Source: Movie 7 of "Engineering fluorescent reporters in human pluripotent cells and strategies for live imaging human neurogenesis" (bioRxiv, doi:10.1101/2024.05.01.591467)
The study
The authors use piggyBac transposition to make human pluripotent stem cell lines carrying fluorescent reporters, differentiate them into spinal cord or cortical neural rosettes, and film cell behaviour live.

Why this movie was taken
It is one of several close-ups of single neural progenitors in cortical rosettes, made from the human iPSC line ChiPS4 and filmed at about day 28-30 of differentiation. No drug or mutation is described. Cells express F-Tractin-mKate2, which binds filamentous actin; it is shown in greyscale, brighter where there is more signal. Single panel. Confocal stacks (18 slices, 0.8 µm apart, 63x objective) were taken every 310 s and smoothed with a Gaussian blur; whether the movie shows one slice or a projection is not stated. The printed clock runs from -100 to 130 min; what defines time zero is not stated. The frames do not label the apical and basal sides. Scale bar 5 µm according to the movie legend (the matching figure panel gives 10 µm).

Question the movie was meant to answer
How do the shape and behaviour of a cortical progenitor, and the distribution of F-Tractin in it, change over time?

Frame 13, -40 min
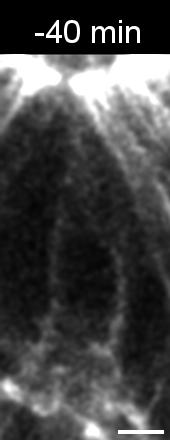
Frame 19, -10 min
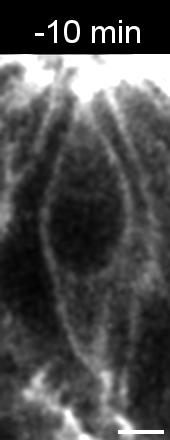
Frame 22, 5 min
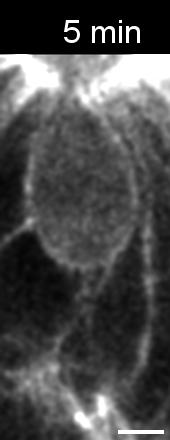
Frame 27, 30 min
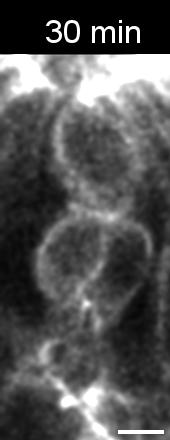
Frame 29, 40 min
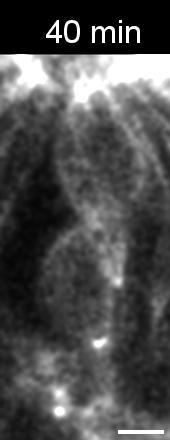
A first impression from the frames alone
F-Tractin builds a one-sided cap on the basal face of the nucleus just before probable envelope breakdown, then disperses. Frames: the band is barely detectable at -10 min and clear along the basal edge of the oval at -5 min, with no matching apical band. My earlier note records it as a cup at 0 min, when the oval fills with probe, and by 5 min it has dispersed. It therefore lasts about one to two frames, sits inside the cell away from the plasma membrane, and coincides with arrival of the body near the apical belt. Established: nuclei move apically in G2, and perinuclear actomyosin forms in prophase in some human cell lines. Inference: a polarised version could push the nucleus over the last few micrometres, hold it apically against rebound, compact chromosomes at envelope breakdown, or mark cytoplasm compressed behind the nucleus.

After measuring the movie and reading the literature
Actin line behind nucleus before division: already reported
Minutes before a human cortical progenitor divides, an actin-probe line appears on the side of its nucleus facing away from the rosette centre; I could measure it in two cells, the source paper already describes it, and nothing here shows that it is strictly one-sided or that it pushes the nucleus.

A neural progenitor's nucleus travels to the apical surface before dividing. Here a thin F-Tractin line appears at the basal edge of the dark oval, taken to be the nucleus, just before the oval fills with probe, taken to be envelope breakdown. The tests that would settle what it is (nuclear marker, phalloidin, cytosolic control, z-stack, inhibitors) cannot be run on these files, so cause and function stay untested.

The line is real at -5 min. A score requiring it to exceed both flanks stays at 0.3-8.9 grey levels over frames 1-17 in three column windows, and reaches 11.8, 25.3 and 32.2 at -5 min. At -10 min it is 9.8-12.2, close to one value of 9.5 at -15 min. The band measures 94 against 64 in the cytoplasm behind it. Drift and repeated frames are excluded.

Three measurements go against the first reading. At -10 min an apical line scores 7.5-10.3, about equal to the basal one; only at -5 min is the basal side clearly stronger. The sides lie against the cell membrane and cannot be judged. The cup at 0 min lies about 2 µm further basal and may be the cell's own cortex, so dispersal is not shown either.

The line was measured in 2 of 2 close-up apical divisions. In Movie 6, two of three windows score 11.6 and 9.1 at -5 min, with apical near zero; -11 min is within noise by score though visible. Movie 8 cannot be assigned, Movie 5 has no division, and my search of Movie 4 failed to find mitoses.

The best explanation is the prophase perinuclear actin network of human cell lines, most visible where the nucleus faces thick basal cytoplasm. A full rim that only looks one-sided remains as likely as true polarity; Fig. 4G shows bright edges along much of the oval. Pushing is disfavoured: the line moves about 2.2 µm basally in Movie 6 and 0.8 µm apically here, two cells at five-minute sampling.

The source paper reports the finding outright: enrichment at the basal nuclear membrane before breakdown, with a proposed role in preventing basal chromosome displacement. Fig. 4F shows this same cell with an arrowhead at -5 min; 4E and 4G show other cells. Figs S2 and S3 add no test of it. Norden et al. described longer-lived actin basal to nuclei in fish retina. The observation is sound but not new; what I add is a caution that one-sidedness is unquantified in what I read.

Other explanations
1. A full perinuclear rim that only looks basal, because its sides merge with the cortex and its apical end lies under the bright belt: about 50% as the reason for one-sidedness (compatible with the best explanation). For: apical line in frame 19, Fig. 4G edges. Against: Movie 7 at -5 min and Movie 6, basal above apical. 
2. Compressed cytoplasm, i.e. probe volume rather than polymer: about 12%. For: basal cytoplasm brightens 45 to 64. Against: the line exceeds the cytoplasm behind it by 30 grey levels and is thin. No volume control. 
3. A neighbour's membrane or own cortex crossing the section: about 10% for frame 20, about 50% for the frame 21 cup. Against, for frame 20: follows the oval's edge, brief, and recurs at the same stage in Movie 6. 
4. Noise, drift, saturation, repeated frame: under 3% for frame 20; frame 19 is weaker. 
5. Pushing, holding against rebound, compacting chromosomes: none tested. Holding is the authors' proposal; pushing is disfavoured by the motion in 2 cells.

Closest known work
Nearest: the source preprint 10.1101/2024.05.01.591467 (opened): same cell, same frame, same claim. Left as new: nothing about the finding itself; only the cautions on polarity and the two-cell motion measurement. 
PMC6634967, Booth 2019 (passages): LINC-dependent actomyosin on the cytoplasmic face of the envelope before breakdown in human cells; the source paper describes it as surrounding the whole nucleus. 
PMC13258745, Sheidaei 2026 (passages): the network in more human lines, contraction pushes chromosomes inward; no basal cap in the passages read. 
PMC7262599, Stiff 2020 (passages): prophase perinuclear actin ring in U2OS, linked to centrosome positioning. 
PMC2791877, Norden 2009 (passages): in zebrafish retina F-actin often accumulates basal to the nucleus, with active myosin basal to apically moving nuclei; it persists through interphase and is not described as a prophase line.

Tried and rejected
One-sidedness as proven: rejected; apical line at -10 min, noisy apical window. Polar unwrapping: inconclusive, rim merges with lateral membranes. Second division in Movie 7 (left, 90-110 min): pre-breakdown stage not in view. Movie 8: lines not separable from membranes. Movie 4: automatic search failed to find mitoses, so its silence does not count. Drift and duplicates: excluded. Searches for a prophase cap in other neuroepithelia found none; the index is partial. The formin-based hindbrain pushing I recall was not found and is not used.

